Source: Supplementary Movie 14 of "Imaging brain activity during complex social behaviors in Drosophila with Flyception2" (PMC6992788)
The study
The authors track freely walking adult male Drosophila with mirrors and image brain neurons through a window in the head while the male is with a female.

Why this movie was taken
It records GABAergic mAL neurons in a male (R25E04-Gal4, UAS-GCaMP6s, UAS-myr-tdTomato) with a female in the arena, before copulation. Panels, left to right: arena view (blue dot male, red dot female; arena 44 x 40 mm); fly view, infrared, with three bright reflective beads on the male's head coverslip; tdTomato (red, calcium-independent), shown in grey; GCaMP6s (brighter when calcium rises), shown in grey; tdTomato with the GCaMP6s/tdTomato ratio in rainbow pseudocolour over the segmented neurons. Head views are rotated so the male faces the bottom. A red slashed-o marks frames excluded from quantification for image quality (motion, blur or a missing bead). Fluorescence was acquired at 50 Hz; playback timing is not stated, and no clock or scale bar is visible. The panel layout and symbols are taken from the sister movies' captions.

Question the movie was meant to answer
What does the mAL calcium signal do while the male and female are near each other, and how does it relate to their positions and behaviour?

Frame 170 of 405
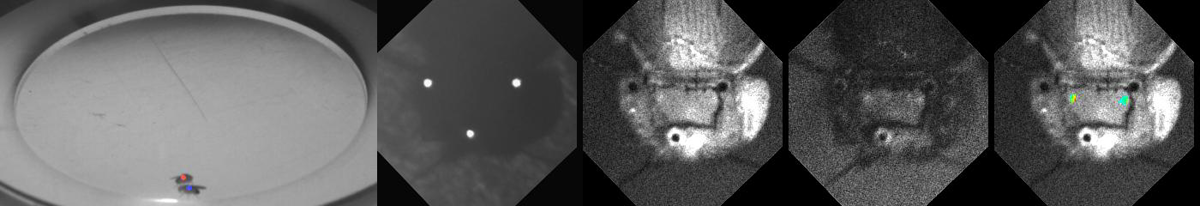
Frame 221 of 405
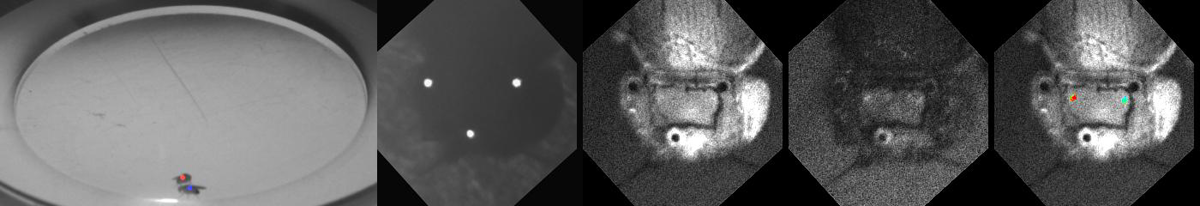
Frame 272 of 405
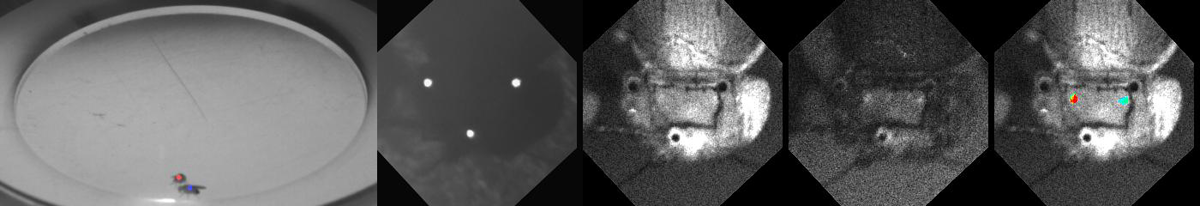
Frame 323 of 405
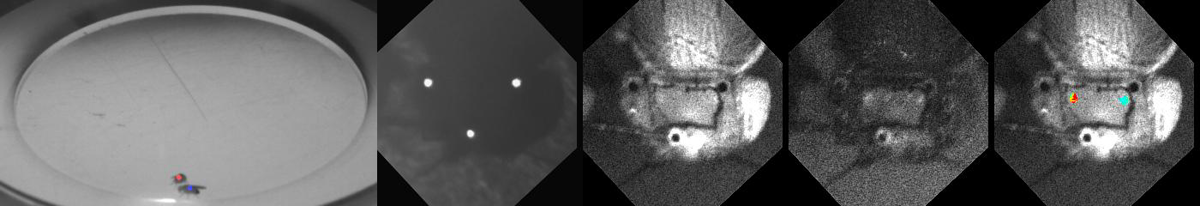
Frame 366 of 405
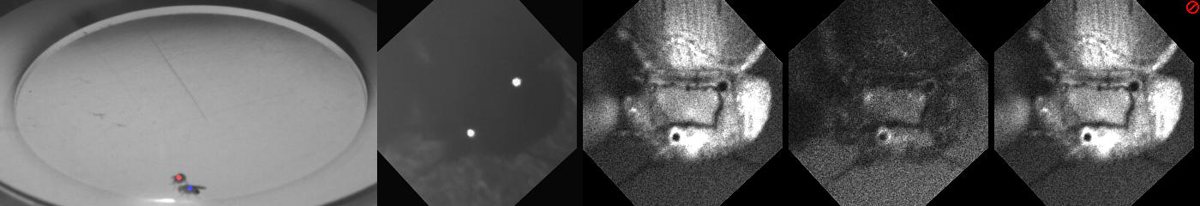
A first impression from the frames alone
MAL response is much stronger in the hemisphere facing the female. Seen: the ratio on the female's side climbs from middle to upper range and stays there, while the opposite region rises only from low toward middle and then slips back. Known: foreleg taste pathways drive mAL, and some male mAL neurons form an ipsilateral neurite. Inference: mAL may carry information about which side the female is on, rather than acting as a single inhibitory brake. Caveat: the same side read slightly higher from frame 1, and GCaMP6s brightens by a similar fraction on both sides, so background and tdTomato probably exaggerate the difference.

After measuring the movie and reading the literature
One brain side stays brighter near a female
In one encounter by one male fly, inhibitory mAL neurons on the right of the brain kept a higher calcium signal than those on the left while a female stood on his right, but the paper already plots this and the difference did not follow the female's side in other movies where that could be tested.

The decisive test of a side code, the same male with the female close on his left, is not in the movies opened. Where the female's side could be measured in other mAL movies, the prediction failed in 2 of 2.

mAL neurons are GABAergic cells thought to restrain P1, the neurons that drive courtship. The first reader saw the cluster on the female's side looking much more active and proposed that mAL reports where she is.

The picture is real. In this one bout the displayed ratio is higher in the male's right hemisphere in 326 of 326 usable frames, rising from 0.38 to 0.70 of the colour range while the left goes from 0.23 to 0.33 and back to 0.28. The female is on his right throughout. But the gap exists at frame 1, and the left has more red-channel contrast, which lowers its ratio. In background-subtracted green the left is brighter first (24.9 vs 11.9 at frames 111-143), the sides are equal at about 181-300, and only then does the right lead (34.0 vs 26.4 at 301-364).

The source paper plots this: Fig. 3b shows left and right hemispheres beside the female's angle. Normalised, they rise together to about 130% by 4 s, then the left falls to about 70% while the right holds near 150%. The split starts as the angle declines from its peak. The text does not discuss it for mAL.

In Movie 15 the female stays on the right during contact, yet the gap reverses from +0.17 to -0.26 and left green truly increases. In Movie 16 the left is higher in 19 of 19 frames with the female on the right, and the correlation with bearing is -0.29, at the edge of its null. In Movie 13 the right is higher in 445 of 445 frames during copulation. In Movie 17, apparently the same male, the right leads in 84% of frames with the female mostly about 22 mm away; her side there could not be measured.

Measurements against my own reading: the gap in this movie does grow with bearing at first, a fixed offset cannot explain the late divergence or the Movie 15 switch, and right tdTomato contrast also rises (4.4 to 12.6), so drift contributes.

Most likely both clusters respond to close encounter over a preparation-specific offset. Whether the late divergence is independent recruitment or drift is untested. Side-specific input to these neurons is also an older idea, known to me only by a cited title. The observation is partly confirmed and already in print; the side-code interpretation is not supported.

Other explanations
1) mAL encodes the female's side, about 6%. For: this bout, including the early growth of the gap with bearing. Against, Movie 15: female stays right (median bearing +23 to +57 degrees from frame 247), yet right-minus-left goes from +0.17 to -0.26, with left green 30 to 41 and right 22 to 18; correlation of bearing with the difference 0.10, n=158 frames, shift null -0.18 to 0.19. With the female 13 mm to the right before contact, left was also equal or higher. Against, Movie 16: female on right (19 frames), R>L in 0 of 19; female on left (107 frames), R>L in 60%; correlation -0.29, n=313, null -0.29 to 0.27, so if anything the opposite sign, not significant.
2) Genuine independent recruitment of the two hemispheres unrelated to female side (taps, posture, wing use), about 20% as the main cause. For: Movie 15 switch, with wing extension toward the female at about 593-617; Movie 17 right-only rise; late divergence here. Against: leg contacts are not resolved; only green-channel evidence in few bouts.
3) Purely optical or segmentation effect without calcium change, about 9%. For: tdTomato contrast in the right ROI rises from 4.4 to 12.6 over the movie, a calcium-independent change showing focus or masking drift. Against: compact green spots brighten on both sides while mid-brain green rises only from about 85 to 91.

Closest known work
PMC6992788 (opened; the source and nearest): same recording, both hemispheres and female angle plotted in Fig. 3b. Left over: only the comment that dominance does not follow female side in Movies 15 and 16.
PMC4695383 (passages opened): mAL suppresses courtship; no left-right comparison in those passages.
PMC5861360 (passages opened): some male mAL have an ipsilateral neurite; states mAL control alternate wing motion; anatomy and development, no imaging during behaviour.
PMC5684138 (passages opened): ipsilateral neurite, and male foreleg afferents that cross the midline, which would blur a strict side code.
PMC10622783 (passages opened): review, nothing on lateralised mAL responses there.
Koganezawa et al. 2010 (NOT opened; title only, in the PMC5861360 reference list): 'The shaping of male courtship posture by lateralized gustatory inputs to male-specific interneurons', apparently the nearest prior idea.

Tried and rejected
Far-background patch below the head: as bright as the mAL ROI in green, so dF/F divided by values near zero. Fractional change after mid-brain subtraction: unstable for the same reason; absolute contrast used. Hue is a monotonic display readout, not a calibrated ratio, and compresses low values. Body-axis bearing: works in Movie 14 (reproduces the course of Fig. 3b, peak 58 instead of 75 degrees) but fails in Movie 17, where the male is on the rim and the sign flips (-54 to +45) with no pose change; I therefore withdraw the earlier statement that the female was on his left there (by eye only). Head direction was assigned as leftward from crops, not tracked, so frames where he turned away (Movie 17 early) are invalid. The mirrored-image alternative was rejected: arena view, female's blur at image left and the authors' right/left labels agree.

